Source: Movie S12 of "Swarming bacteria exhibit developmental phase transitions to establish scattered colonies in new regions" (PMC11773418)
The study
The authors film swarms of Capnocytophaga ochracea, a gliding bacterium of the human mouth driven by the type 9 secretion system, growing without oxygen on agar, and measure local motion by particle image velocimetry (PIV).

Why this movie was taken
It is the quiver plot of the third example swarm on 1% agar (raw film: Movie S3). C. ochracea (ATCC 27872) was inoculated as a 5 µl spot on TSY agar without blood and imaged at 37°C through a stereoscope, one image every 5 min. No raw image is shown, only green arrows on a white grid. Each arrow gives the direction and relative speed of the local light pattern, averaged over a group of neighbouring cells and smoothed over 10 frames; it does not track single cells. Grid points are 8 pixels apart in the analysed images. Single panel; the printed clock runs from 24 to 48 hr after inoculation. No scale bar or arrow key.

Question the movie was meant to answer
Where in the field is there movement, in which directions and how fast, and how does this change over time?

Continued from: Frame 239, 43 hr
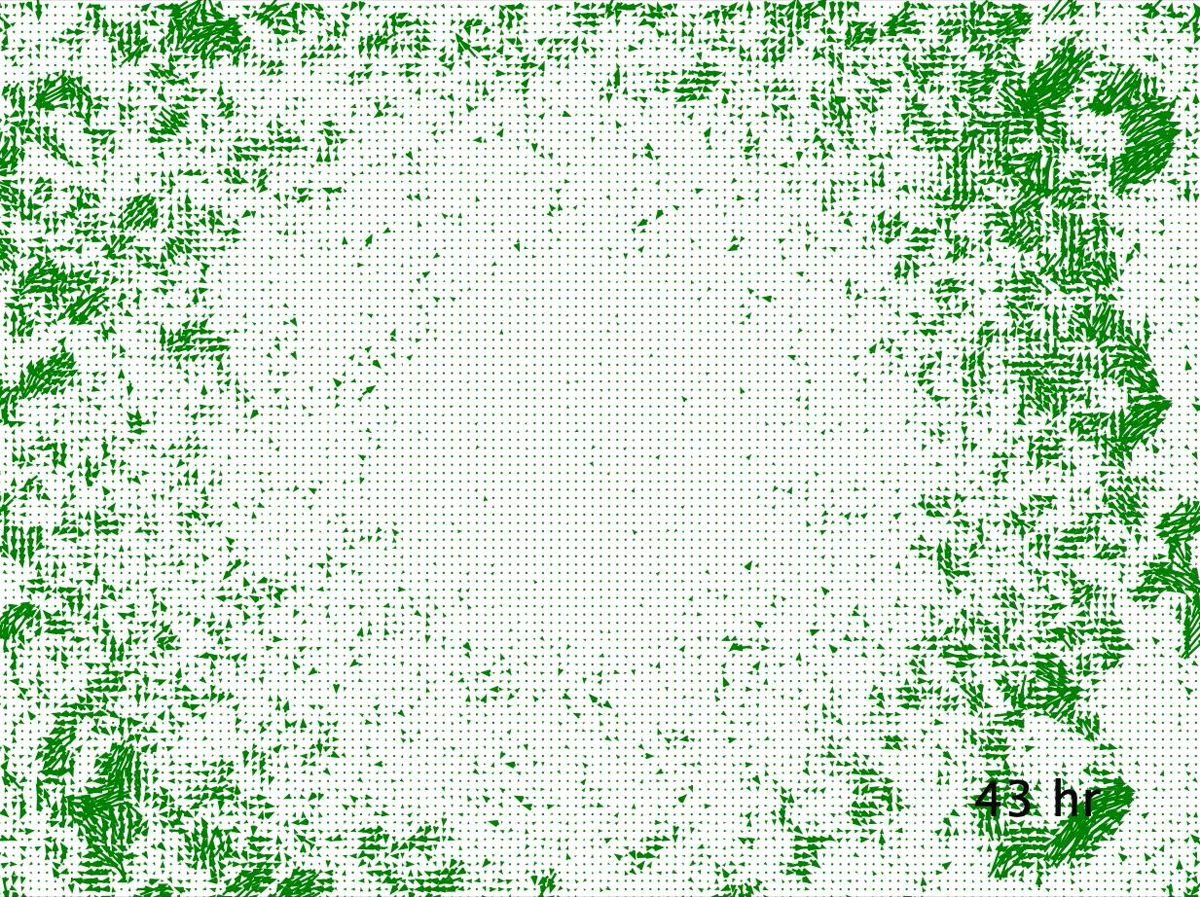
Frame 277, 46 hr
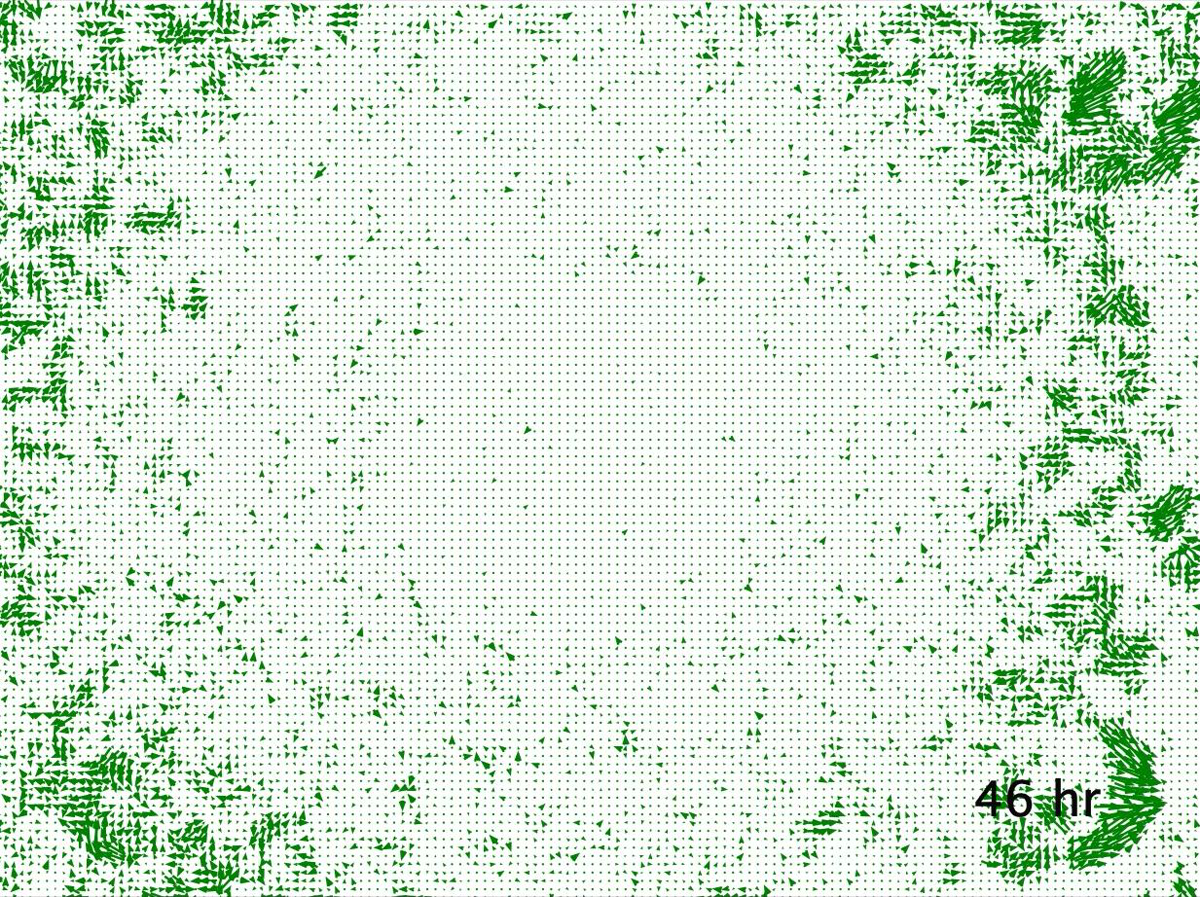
The swarm's shared motion now survives mainly in two lobes at the ends of the right flank, while cells elsewhere lose coordination. At the lower right, a limb grows back and completes a crescent by about 44 hr that lasts to 46 hr, outliving earlier loops, yet its tip advances only about one grid spacing per hour. Arrows on its two limbs are drawn converging on the tip, but with the inverted vertical component they fan outward, and the raw film shows the whole curved bundle moving outward across its length. The lobe is therefore still bulging; cells may also glide along the margin, unseen.

Between these lobes, the mid-right front barely advances. A stream briefly links it to the patch below, peaks near 45 hr and breaks, and the front then fragments. Losing alignment behind the tip may therefore have preceded stalling. The upper-right crescent reaches the field's edge and gains a broad inner base.

The left, top and bottom thin, probably through crowding, drying or nutrient shortage. Passage out of view may contribute, but the raw film gains texture as bright clumps thicken behind the front, so lost texture is unlikely.

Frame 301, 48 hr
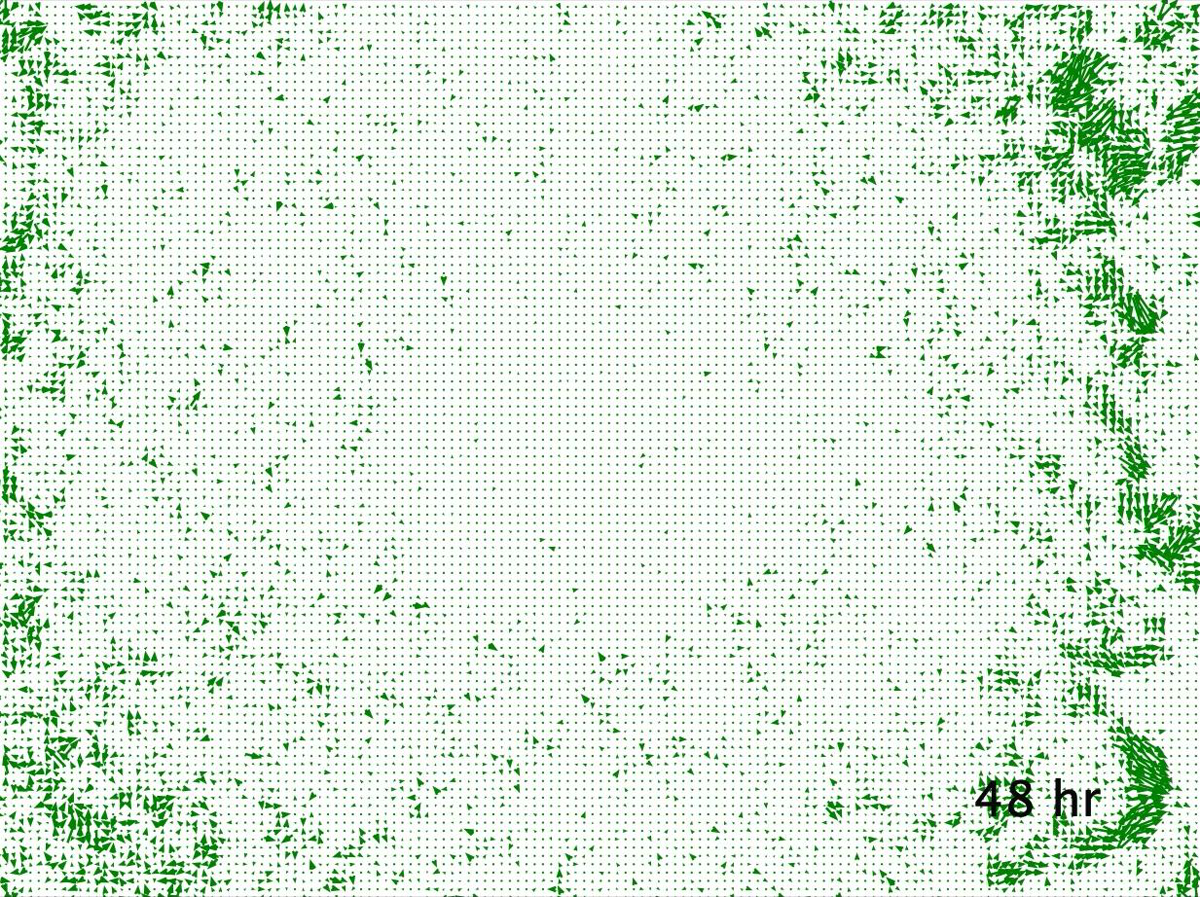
The swarm's shared motion contracts to a thin right-flank margin as the quiet zone reaches nearly to the front. On the mid-right, inner patches disappear and a small arch loses its inner limb, leaving a slender chain of realigned patches. Their outline gains only about one grid spacing, so regained alignment does not restore advance; I should not have linked stalling so closely to lost alignment. Cells there may be shuffling or pushing in place, perhaps limited by drying agar or nutrients.

The lower-right crescent persists, its lower limb lengthening inward while its tip slows to about one spacing over the whole interval. At the upper right, the crescent's base first thickens, then its inner limb and base form one band as the outer limb thins and separates at the field's edge. Cell groups there are still rearranging.

On the left, activity retreats toward the field's edge and the lower-left patch loosens. By 48 hr, most of the field lacks detectable coordinated motion, which does not show that its cells are motionless or dead.

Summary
*Capnocytophaga ochracea* cells are thought to glide by moving adhesins that the type 9 secretion system exports; without that system they do not move [PMC9127263]. Packed on agar, cells can move as groups while growth adds more. At 24 hr the colony showed a closed ring of radially aligned motion at the margin of a nearly still dense spot; in the raw film (Movie S3) this margin crept outward by only about two grid spacings by 32 hr, then almost stopped. Outside it a thin swarm was already active, and by 26–28 hr it had organised into lobes that advanced about one to three grid spacings per hour. Their edges are thin bright bundles that sweep broadside. By 33 hr the ring had faded to scattered arrows, and motion formed an outward-moving belt of patches that repeatedly merged, split and curled. The left flank reached the field's edge around 32 hr. The quiet zone kept widening, and after about 41 hr strong motion was mainly on the right. By 48 hr it survived in a thin right-flank margin, with remnants on the left. Behind the belt bright clumps accumulated, so crowding, drying or nutrient shortage explains the quieting better than lost image texture.

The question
The movie answers partly. Where is clear: movement ran from ring and outer patches (24 hr), to lobes around the colony (28 hr), to a belt (33 and 39 hr), to a thin margin (48 hr). Direction needs care, because the plot inverts the vertical component: ring arrows point inward at the top and bottom although the raw film shows the margin moving outward everywhere, and diagonals are mirrored. Read that way, ring and lobe edges mostly moved outward, with mixed directions behind them. PIV also follows a line-like bundle only across its length, so streaming along it would be missed. Speed is only relative, because there is no scale or arrow key. The visible right-hand outline slowed to about one spacing or less per hour near the end. False arrows on bare agar early on, 50-minute smoothing and lobes leaving view limit the answer, and gliding cannot be separated from growth.

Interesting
First, quieting overtook spreading. On the right flank, the quiet zone's border moved outward by roughly 45 grid spacings between 28 and 48 hr, the front by only about 16, narrowing the belt. As motion fell, the raw film there gained texture in clumps that stayed in place. Cells may settle into mounds as density rises or nutrients fall. I am confident of the narrowing, not the cause. High-magnification tracking of sparsely labelled cells behind the front, with fresh medium or moisture added, would test it.

Second, motion strength and edge advance separated: at 30–32 hr long arrows at the upper right accompanied little advance, while at 43 hr a loosened mid-right front still advanced. Motion may be spent rearranging cells. I am moderately confident; raw-film edge tracking, and comparison with a gliding mutant, would separate gliding from growth.

Third, crescents formed around still pockets, and the lower-right one lasted from about 44 to 48 hr. In the raw film they are curved bundles moving outward, so bulging lobes are the likeliest reading. I am fairly confident of the outward movement; whether cells also stream along the margin needs single-cell tracking.

